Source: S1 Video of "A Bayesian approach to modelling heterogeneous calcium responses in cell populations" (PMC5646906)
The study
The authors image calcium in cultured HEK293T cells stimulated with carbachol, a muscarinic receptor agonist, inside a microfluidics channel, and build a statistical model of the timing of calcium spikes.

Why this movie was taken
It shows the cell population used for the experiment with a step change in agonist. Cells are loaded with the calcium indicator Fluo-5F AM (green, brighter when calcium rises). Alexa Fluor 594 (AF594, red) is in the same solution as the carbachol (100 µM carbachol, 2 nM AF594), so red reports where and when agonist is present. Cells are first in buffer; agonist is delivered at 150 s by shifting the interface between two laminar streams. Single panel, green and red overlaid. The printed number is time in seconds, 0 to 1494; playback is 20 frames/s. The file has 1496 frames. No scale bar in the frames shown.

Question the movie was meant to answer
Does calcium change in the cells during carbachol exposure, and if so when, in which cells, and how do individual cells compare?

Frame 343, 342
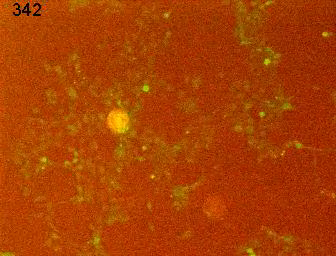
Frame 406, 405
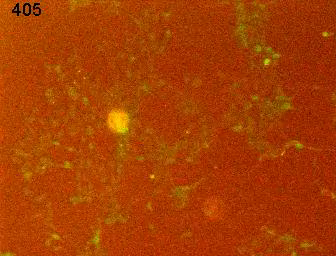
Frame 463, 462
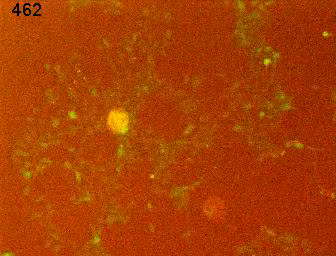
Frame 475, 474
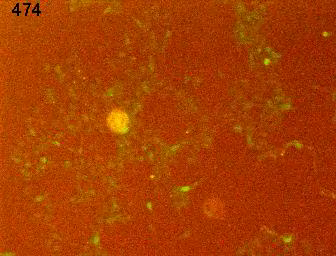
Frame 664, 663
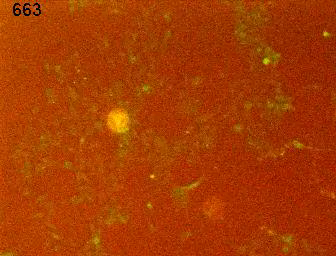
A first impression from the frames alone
A fast starter slows threefold while a slower starter hardly changes. The left cell's interval grows from about 21 to nearly 70 s. The cell above and right is about 51 s apart early and still 48-63 s late, with ups and downs in between (for example 60, then 42 s). Both end near one minute. The late spikes of both are strong, so waiting time changes without an obvious loss of release. Inference: slowing may depend on how often a cell fires, as cumulative store loss predicts, rather than on a common time-dependent fall in receptor signalling. Two cells cannot establish this, and the measured slowing across all persistent spikers must be examined cell by cell.

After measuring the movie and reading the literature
Fast-firing cells do not slow down the most
Under constant stimulation every one of 32 clearly measured cells spaced its calcium spikes further apart with time, and the cells that fired most often did not slow the most, so the contrast between two neighbours does not show that each spike wears the cells down by the same amount.

Two neighbouring HEK293T cells in constant carbachol do behave differently. The left one fires every 18-19 s until about 300 s and then slows steadily to about 68 s. The one above and right fires every 47-52 s from 250 s and ends at 48-63 s. Spikes in both stay large, and drift, saturation, repeated frames and falling agonist do not explain the contrast.

'Hardly changes' is a matter of where one starts. Just after agonist arrives the second cell's intervals run 21, 33, 42, 45, 45, 51 s: it slowed more than twofold, before the first reader's window opened.

The reader suggested that slowing depends on how often a cell fires. Over the field, 32 of 32 strictly selected persistent spikers slowed, median 3.3-fold, and 91 of 91 under looser rules. The fastest third slowed 2.7-fold over about 36 spikes, the slowest third 4.4-fold over about 10. Simulated cells that pay the same store cost per spike show the reverse, a strong negative link between starting interval and slowing (rho about -0.80), against +0.41 here. Early spike count did not predict later slowing. A uniform cost per spike is therefore unlikely.

What replaces it is open. Elapsed time fits better than spike number in 31 of 32 cells, but simulated depletion whose size differs between cells passes that same test in 20 of 20 runs, so it cannot establish a clock. Slow starters also have wider spikes with greater area, which could mean more calcium lost per spike. And the tendency for slow starters to slow more fades with later baselines; one floor-corrected analysis of the less clean set leans toward the reader's view. I keep only the claim that, on fold change, fast firers in this field did not slow more. Desensitisation and cell-specific depletion are both untested.

The source paper shows the raw traces and raster (Fig 1) and tests interval distributions on these cells (Fig 2), but I found no cell-by-cell slowing analysis in the passages read. Ramlow and colleagues already describe gradual interval growth in HEK cells with large cell-to-cell differences and fit it with store depletion. The two-cell contrast is ordinary; the modest addition is the population comparison, from one movie with no repeat.

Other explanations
(1) Uniform cumulative store loss per spike (first reader's 'depends on how often a cell fires'). For: L against AR after 343 s; amplitude falls, median late/early 0.63. Against: tercile order, early count without effect, rho sign opposite to simulation. 0.1. 
(2) Cell-specific store depletion with slow refill (as Ramlow et al. fit per cell, mean refill 800 s). For: slow starters have wider spikes (half-width terciles 5.4, 7.0, 8.1 s; rho 0.62, p 0.0002) and larger area per spike (rho 0.47, p 0.007), so they may lose more calcium each time; a simulation of this gives rho 0.10 (-0.14 to 0.34), close to the data with later baselines; cumulative spike area fits slightly better than number (0.325 against 0.341). Against: area still fits worse than time (0.325 against 0.262), and a leaky spike counter with a shared 200-1600 s memory fits worse still (0.367-0.544), though neither test allows cell-specific parameters. 0.45. 
(3) Missed weak spikes: excluded in AR, unlikely in L. 0.03. 
(4) Falling agonist, drift, bleaching: red steady, no drift; small green decline cannot move spike times. 0.03. 
(5) Baseline window: contributes for certain to 'hardly changes'. 
(6) Crowding and merged peaks in fast cells: present (for example x43,y160 at 216-342 s) and could lengthen their measured early interval and shrink their fold; later windows avoid most of it and give no significant raw trend either way.

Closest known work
PMC10754692 (Ramlow, Falcke, Lindner 2023; opened in passages) is nearest. Same: HEK cells under constant stimulation, intervals gradually increase ('cumulative refractoriness'), with strong variation between cells in transient length (3.5 +/- 1.9 intervals) and added interval (200 +/- 80 s), including one cell with short transient and large lengthening and one with the opposite; attributed by model to cell-specific store depletion and slow refill. This already covers the two-cell contrast. Left as new: only the comparison, across cells in one field, of slowing against starting rate and of elapsed time against spike number, which I did not find in the passages read. PMC12373179 (HEK293 model, 2025; opened in passages): says prolonged carbachol can cause receptor desensitisation and other slow processes that change average intervals, and removes such trends; no comparison of this kind seen. PMC12341962 (HEK293 without store-operated entry; abstract opening only): influx and IP3 balance shape period. PMC5646906: the source.

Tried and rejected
Results against my reading: (a) simulated controls show better fit on time than on number does not separate a clock from cell-specific depletion; (b) 'slow starters slow more' fails with later baselines; (c) after subtracting a 12 s floor, the set without the contamination filter gave rho -0.28 to -0.34 (p 0.009-0.04, N 55-59), the direction the first reader predicted, in three of four windows; same sign but not significant in most strict and loose windows; (d) slow cells release more signal per spike, favouring depletion; (e) slowing is not monotonic in every slow cell: x167,y33 ran 60 to 237 then 153 s, and x26,y190, after 453 s, fired again about 270 s later at the end of the movie (a check trace). (f) Six of 41 strict and 21 of 122 loose regions stopped before 1000 s and are excluded from fold changes. (g) Half-rise time of about 400 s unrelated to starting interval is weak, since a fixed record length favours it. (h) Total count against fold (rho -0.63) is circular, because slowing lowers count. Also rejected: adding equal seconds to all cells (RMS 0.65). A check crashed on a missing class; a check asked for a figure not available.

